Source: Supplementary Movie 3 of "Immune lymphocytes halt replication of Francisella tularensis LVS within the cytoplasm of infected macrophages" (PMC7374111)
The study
The authors infect mouse bone marrow-derived macrophages in culture with the attenuated live vaccine strain (LVS) of the intracellular bacterium F. tularensis. They use fixed and live microscopy to follow where the bacteria are and what happens to the host cells, with or without added lymphocytes.

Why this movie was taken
It is part of the description of single infected macrophages late in infection, with no lymphocytes described as added. Bacteria carry GFP (green). DIC (grey) shows the outline of the macrophages. DRAQ7 (pink in the movie) is a dye that cannot cross intact membranes and labels nucleic acid only in cells whose membrane is compromised. Single merged view, spinning-disk microscope, one image every 10 min for about 24 h, between 24 and 48 h after infection (50 bacteria added per macrophage). Scale bar 20 µm by the movie legend (the matching figure legend says 50 µm).

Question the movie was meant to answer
How do the shape and membrane of an infected macrophage, and the bacteria associated with it, behave over this period?

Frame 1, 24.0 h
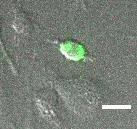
The system is a mouse macrophage serving as a growth chamber for Francisella tularensis LVS. Macrophages normally engulf bacteria and digest them in phagosomes. Other work shows that Francisella escapes the phagosome using a type VI secretion system and multiplies in the cytosol. There, leaked bacterial DNA can trigger the AIM2 inflammasome and lytic death; this was worked out mainly with F. novicida, and LVS activates AIM2 more weakly (PMC10230036). The movie tests how long an infected cell keeps its shape and membrane, and where its bacteria go if it fails: GFP reports the bacteria, and DRAQ7 reaches nucleic acid only if the membrane is breached.

At 24 h one macrophage is already packed with bacteria. GFP fills most of its body as a near-continuous mass, consistent with extensive cytosolic replication, although this view cannot resolve single bacteria or rule out vacuoles. The bacteria leave a weakly labelled central notch, probably the nucleus. The cell is compact, thick and oval, with thin processes at both ends that may be retraction fibres or remaining adhesions. It shows no clear DRAQ7 signal, so its membrane still appears to exclude the dye despite the load. A faint GFP trace beside it could be a few bacteria in a thin process or outside the cell. The neighbouring macrophages lie flat and spread, with little or no GFP, so the burden is very uneven between cells.

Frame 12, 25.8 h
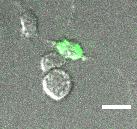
The infected macrophage holds its ground as a stationary, intact host while its GFP-negative neighbours remodel around it. It keeps its bacterial mass and its end processes and still shows no clear DRAQ7 signal. By 25.8 h its body has become more angular and drawn out between those processes, suggesting that it remains anchored and that its cortex can still change shape.

A smaller macrophage crawls up alongside the large flat one, reaches the infected cell by 25.0 h and stays close to it. Macrophages do probe infected or dying cells, but no GFP visibly passes to it, so this may be chance contact.

The large neighbour pulls in its spread edges, fastest after 25.2 h, and becomes a thick sphere by 25.8 h. It excludes DRAQ7, so rounding before division is plausible; detachment or early death is also possible. The faint GFP trace noted at 24 h does not persist, so it was probably not a stable bacteria-filled process.

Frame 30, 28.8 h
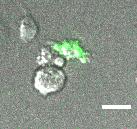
The small macrophage beside the infected cell abruptly starts what looks like programmed death. It stays compact for over two hours, shrinks slightly by 28.3 h, then breaks into several rounded lobes by 28.8 h, with no lasting DRAQ7 signal. Lobes that still exclude dye fit apoptotic blebbing, in which caspases typically activate ROCK and actomyosin squeezes the cortex, better than lytic rupture. Reversible blebbing remains possible. It has no clear GFP, so a heavy bacterial load is an unlikely cause, though a few bacteria or signals from the infected cell could contribute.

The infected macrophage outlasts it, still without convincing DRAQ7 uptake. From about 27.8 h it draws out and its outline turns ragged, while GFP extends into the thickened end processes and becomes patchier in the body. Bacteria are probably being redistributed as the host's cortex deforms; no release is evident.

The large neighbour stays round for three hours without dividing, then turns lumpy with a small protrusion, so my earlier idea of rounding for mitosis now looks less likely than stress or poor adhesion.

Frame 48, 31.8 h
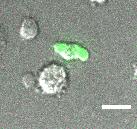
The small macrophage completes its death and its membrane fails. It separates into rounded bodies and a string of small vesicles by 29.8 h, so the reversible blebbing I left open now looks unlikely. The lobe beside the infected cell collapses to a faint outline at 30.0 h, and ten minutes later a DRAQ7-positive cloud surrounds that spot, stretching over 25 µm or so toward the next macrophage. This lobe therefore probably held the nucleus, and its rupture released nucleic acid. The cloud is faint by 30.3 h and gone by 30.5 h, as loose chromatin would disperse. The other lobe becomes a pale ghost by 30.8 h without DRAQ7, perhaps because it held little DNA. Secondary lysis of apoptotic bodies that no neighbour cleared fits best.

The infected macrophage still excludes DRAQ7 and retains its bacteria. Its ragged edge persists until about 30.3 h, then smooths as the end processes draw in, leaving two blunt, GFP-filled lobes around a weaker centre by 31.8 h. Loss of adhesions and a relaxing or swelling cortex could explain this; the more even GFP fits bacteria packing the remaining cytoplasm, but does not prove further growth. A rounded GFP-negative macrophage comes up to it at 30.5 h and moves off again without visible GFP.

The large neighbour shrinks slightly and grows knobbly from 31.3 h, suggesting early death, though some knobs may be attached debris.

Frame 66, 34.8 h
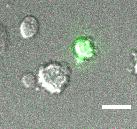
The infected macrophage gives up its elongated, anchored shape and rounds up with its bacteria still inside. It stays drawn out until 33.3 h, when a GFP-containing process protrudes from one end, so its cortex was still active. Within the next half hour both ends pull in to give a smooth oval, which becomes a compact, near-spherical body by 34.8 h, shifted away from the large neighbour. Adhesions have probably failed while actomyosin tension pulled the cell together. A small GFP-bearing bulge at 34.8 h could be a bleb or a retracting process. Without clear DRAQ7 uptake or ballooning, this looks more like detachment or early apoptosis than lytic pyroptosis. The diffuse GFP haze is probably out-of-focus light from a thicker cell, not released bacteria.

The large neighbour loses its knobs by 32.8 h, reshapes repeatedly and puts out a thin skirt by 34.8 h, still excluding DRAQ7; my suggestion of early death now looks doubtful.

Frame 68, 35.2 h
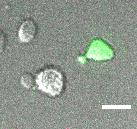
The infected macrophage is not dying after all: it spreads again and pulls away from the large neighbour, still full of bacteria. Between 34.8 and 35.2 h the round body becomes a broad, flat-looking wedge, wide on the far side and narrowing to a GFP-filled knob on a thin neck. The knob hardly moves while the body advances steadily, so it is probably an anchored tail rather than a free bleb. This polarity fits crawling, with actin-driven spreading at the broad side and slow release at the rear, though tension on one remaining adhesion could look similar.

Such rapid respreading argues against my suggestion of early apoptosis at 34.8 h. The GFP becomes more even and its surrounding haze shrinks, supporting out-of-focus light from a thick cell as the haze's source. Bacteria enter the tail, but none visibly leave. A tiny DRAQ7-like speck beside the neck appears once and does not show membrane failure.

The large neighbour withdraws its skirt by 35.0 h, another reversible shape change.

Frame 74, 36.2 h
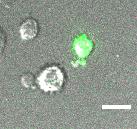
The infected macrophage cannot hold its spread shape: it stays a wedge until 35.3 h, then within ten minutes collapses into a compact ball, still full of bacteria. The body recoils toward its GFP-filled tail, which hardly moves, so the broad edge probably lost its grip while the tail stayed anchored and cortical actomyosin pulled the cell in. The ball then shifts back and forth beside the tail, as a poorly attached, tethered cell would. The tail becomes lumpy, with two lobes by 36.2 h, suggesting retraction, blebbing or early fragmentation; bacteria remain in or on it, with no clear release.

This second rounding weakens the crawling idea, and my statement that the cell was "not dying after all" was too firm, since failing adhesion could precede death. Pinkish tints and specks flicker over the cell without building into a nuclear signal, so lasting membrane failure is not shown. The GFP haze returns with rounding, as expected for a thicker cell. The large neighbour stays round without clear DRAQ7 uptake.

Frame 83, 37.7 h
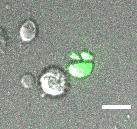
The infected macrophage now breaks its bacteria-filled body into lobes, probably by apoptotic blebbing. It stays compact with its short tail until 36.7 h, then by 37.0 h bulges at two places, one at the old tail and one on the opposite side. The lobes change shape and position every ten minutes or so, and by 37.7 h two distinct pieces sit beside a smooth oval main body. Such rapid remodelling fits actomyosin squeezing cytoplasm into blebs, as I inferred for the small macrophage. Thin connections may persist, so complete separation is not shown.

GFP fills the lobes as well as the body, so bacteria are apparently being partitioned with host cytoplasm rather than spilled. No lasting nuclear DRAQ7 signal appears, arguing against lytic rupture so far. This revives the early apoptosis idea I had discounted at 35.2 h, although reversible blebbing remains possible.

The main body shifts past the old tail site to lie close to the large neighbour, which stays round, without visible engulfment or GFP transfer.

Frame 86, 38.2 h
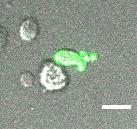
The infected macrophage is still one coherent, motile cell, able to reshape itself with its bacteria aboard. By 37.8 h its two lobes line up as a chain joined to one side of the body. The body then bends into a crescent that touches the large neighbour at 38.0 h, and by 38.2 h it is a long, thinner-looking ellipse along that neighbour's edge, trailing three GFP-filled lobes. Smooth front and knobby rear resemble the polarity seen at 35.2 h, so actin-driven extension with a poorly retracting tail is plausible; passive swinging on a tether could contribute.

The lobes' persistent attachment and this re-elongation weaken my reading of apoptotic break-up at 37.7 h; reversible blebbing or tail retraction now fits at least as well. Pinkish specks appear in the body and lobes at 38.2 h, but similar specks dot the background, so DRAQ7 uptake is unproven. GFP stays with the host, without visible transfer to the neighbour, which merely flexes its rounded outline.

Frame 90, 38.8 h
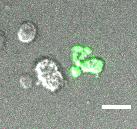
The infected macrophage is dividing its bacteria-filled cytoplasm into more and more lobes. Its three trailing lobes become a cluster of about five by 38.3 h and a beaded chain by 38.5 h. By 38.8 h a round bead and a curled string of lobes sit beside an angular main body. The multiplying beads favour apoptotic fragmentation again over simple tail retraction; dying monocytes are known to form similar beaded protrusions. Thin links probably remain, so separation is unproven.

The lobes stay roughly in place while the body swings around them, along the large neighbour's edge and then away from it. My "motile cell" at 38.2 h was therefore too generous: pivoting on an anchored tail fits better, although the body's shape changes imply a still-active cortex.

GFP fills every lobe, so bacteria are being parcelled out with host cytoplasm, with no clear release. A pinkish patch in the body at 38.5 h does not persist as a nuclear DRAQ7 signal. The large neighbour stays round, then elongates by 38.8 h without visible GFP transfer.

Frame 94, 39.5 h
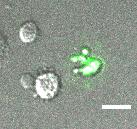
The infected macrophage keeps contracting and reshaping violently as it fragments, yet its lobes still hang together. Its angular body rounds into a dense ball by 39.0 h, broadens at 39.3 h and compacts again by 39.5 h, with short beaded arms and one small bead that looks nearly separate. Lobes merge, shrink or turn over every ten minutes, which fits repeated actomyosin squeezing, probably during late apoptotic blebbing. Body and lobes now shift together, so the fixed tail anchor I proposed at 38.8 h has probably loosened.

GFP stays mainly in the body and larger lobes. Some small beads look nearly GFP-free, so bacteria may be shared out unevenly. The core turns whitish at 39.0, 39.2 and 39.5 h, but so do small beads. Refractile, thickened cytoplasm overlapping GFP could explain this, so DRAQ7 entry remains unproven. The surrounding GFP haze does not establish release.

One lobe comes close to the large neighbour at 39.0 h without visible GFP transfer. That neighbour then extends and retracts small protrusions while moving away, so it is still active.

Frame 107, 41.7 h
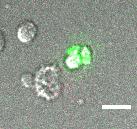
The large GFP-negative neighbour dies by lysis, while the bacteria-packed macrophage still shows no such rupture. At 39.7 h the neighbour is still a dense body bristling with short spikes. Ten minutes later it is a wider, granular, low-contrast remnant, and a DRAQ7-positive cloud spills from one side. This shows that its membrane failed abruptly and nucleic acid, probably chromatin, escaped. The cloud fades over the next two hours, probably by dispersal or degradation, far more slowly than the one at 30.2 h; the chromatin may cling to the remnant. Its protrusions at 39.5 h were therefore no sign of lasting health. Pyroptosis or another necrosis could explain the rupture; without visible GFP, heavy infection is an unlikely cause.

This second cloud makes the infected cell's lack of sustained DRAQ7 more convincing, because the dye again reports rupture here. Its lobes spread into a beaded cluster, regroup around a smoother body by 40.7 h and compact into a few large lobes by 41.7 h. GFP stays in them, so bacteria probably remain membrane-enclosed. Such regrouping suggests prolonged blebbing with persistent connections, and weakens the idea of steady, irreversible fragmentation.

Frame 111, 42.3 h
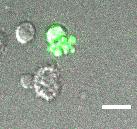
The infected macrophage keeps throwing out and pulling in bacteria-filled lobes, and it now seems to have lost any firm hold on the substrate. The few large lobes of 41.7 h open into branching arms by 41.8 h. One arm thins into a beaded string by 42.0 h, while the main body rounds into a smooth oval that comes up against the lysed neighbour by 42.2 h. Within the next ten minutes the body moves more than its own length away and ends up on the opposite side of its lobes, which have gathered into rounded beads. Tumbling or swinging of a loosely attached cell explains that reversal better than crawling.

Extension and retraction of the arms imply a still-active cytoskeleton, probably in prolonged apoptotic blebbing, and show that the links between lobes persist. GFP remains in the body and lobes. Pinkish patches on the body do not build into a nuclear DRAQ7 signal, so release or rupture is not shown. The neighbour's DRAQ7 cloud has almost gone, leaving an uncleared granular remnant.

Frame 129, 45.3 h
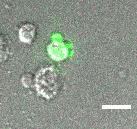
The infected macrophage still has enough mechanical energy to pull its scattered, bacteria-filled lobes back together. By 42.8 h its body is a smooth crescent trailing a beaded arm. It gathers by 43.3 h, opens into branching arms by 44.3 h and spreads widest at about 44.8 h, as a curved body with many beads. Half an hour later only a compact round body and a few lobes remain.

Such regathering implies that most beads stay linked to the body and that actomyosin, and so ATP supply, probably still works. Some lobes may simply be folded above or below the body, out of DIC focus. Eight hours of reversible blebbing is long for apoptosis, so my "late apoptotic blebbing" was too definite; slow or stalled death is possible.

No lasting DRAQ7 signal appears, and GFP stays mostly with the lobes and body. A paler, curved part of the cell presses against a rounded, GFP-negative macrophage at 43.2 h, and lobes meet it again at 44.3 h. That macrophage shows no GFP after either contact. Other work reports contact-dependent transfer of Francisella between living macrophages (PMC4786427), but none is visible here. Faint GFP near the lysed remnant could be haze or a few bacteria. The remnant remains uncleared.

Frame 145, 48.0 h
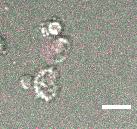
The infected macrophage finally bursts and scatters its bacteria in one abrupt step. At 45.3 h it is still GFP-filled and lobed. Ten minutes later its lobes are gone, an off-centre DRAQ7-positive spot has appeared, and GFP lies outside the cell as a large patch and many fainter spots reaching about 45 µm away. The remnant keeps well under half of its GFP at 45.5 h and under a tenth at 45.7 h, when the spots are sparser and farther out; by 46.0 h they have almost gone. Membrane failure and release therefore coincide. Freely dissolved GFP should have spread out of view within ten minutes, so the patchy cloud is probably bacteria, drifting away or out of focus. Whether they are alive is unknown.

DRAQ7 fills a single, unfragmented mass about 10 µm across by 45.8 h, probably the nucleus, so pyroptosis or another necrosis fits better than the classical apoptosis I favoured, though secondary necrosis remains possible. The lobes vanish with the rupture, as expected if they were continuous with the body. DRAQ7 dims from about 47.7 h, probably as chromatin leaks or breaks down; its spread at 48.0 h is less certain in a noisier image.

The rounded GFP-negative macrophage turns knobbly at 46.0 h, half an hour after the burst, and beads by 46.2 h. Released material could have triggered this, but the timing may be chance. It moves against the remnant and partly regathers by 47.5 h without clear DRAQ7 uptake. Such blebbing therefore does not require a visible bacterial load.

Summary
A Francisella-packed macrophage acts as a membrane-enclosed, mobile container for its bacteria until its membrane suddenly fails. At 24 h GFP already fills most of the cell, consistent with the cytosolic replication known from other work. The host stays anchored and elongated until about 33 h, then rounds up by 34.8 h, briefly respreads at 35.2 h and collapses again by 35.5 h, probably as adhesions fail under actomyosin tension. From about 37 h to at least 45.3 h it extends, splits and regathers GFP-filled lobes without lasting DRAQ7 uptake, so its cortex probably still had energy to contract. Between 45.3 and 45.5 h it bursts: DRAQ7 enters, soon labelling a single mass, probably the nucleus, and GFP scatters up to about 45 µm from the cell. By 46.0 h nearly all GFP has left the remnant and its surroundings, and a DRAQ7-positive remnant persists to 48.0 h.

GFP-negative neighbours also fail: a small one blebs, fragments and releases a brief DRAQ7-positive cloud (28.7–30.8 h; cloud at 30.2 h), a large one lyses within ten minutes (39.7–39.8 h), and another beads by 46.2 h.

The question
The movie answers much of it for one cell. It clearly shows a heavily infected macrophage changing from anchored to rounded (24.0, 34.8 h), then to lobed (37.7, 41.7 h), while its bacteria stay with the body and lobes and DRAQ7 gives no lasting signal. Membrane failure comes late and abruptly, between 45.3 and 45.5 h, together with visible dispersal of GFP. The neighbours' clouds at 30.2 and 39.8 h confirm that DRAQ7 can report lysis here.

It does not show whether the scattered bacteria were alive or infected other cells, whether lobes ever detached fully, or which death pathway acted. One infected cell cannot show what is typical, and there is no uninfected control.

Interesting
1. Blebbing lasted over eight hours and was reversible, unusually long for classical apoptosis; in one of the study's companion movies GFP-filled lobes lasted only about 1.5 h before DRAQ7 appeared. It could be stalled death or non-apoptotic blebbing of a poorly attached cell, as described in stem cells (PMC6414319). I am confident of the reshaping, not its cause. Live caspase-3/7 and annexin V reporters, with caspase or ROCK inhibitors, would test this.

2. Macrophages without visible GFP died or fragmented too. Soluble death signals, undetected or GFP-negative bacteria, or culture and light stress could explain this; I cannot rank them. Uninfected imaged wells, infected unimaged wells and antibody staining for bacteria would separate them.

3. GFP scattered at lysis, and no neighbour visibly gained it, even after repeated contact before the burst. Contact-dependent transfer between living macrophages is known for Francisella (PMC4786427), and in both companion movies GFP appears beside other nuclei after an infected cell bursts. I am confident of the scattering here, less so that the patches are intact bacteria. Timed counts of live bacteria in the medium, a second bacterial label, a wider field and gasdermin D- or AIM2-deficient macrophages would test release, its mechanism and what the bacteria do next. LVS activates AIM2 only weakly (PMC10230036), so another route to lysis is plausible.

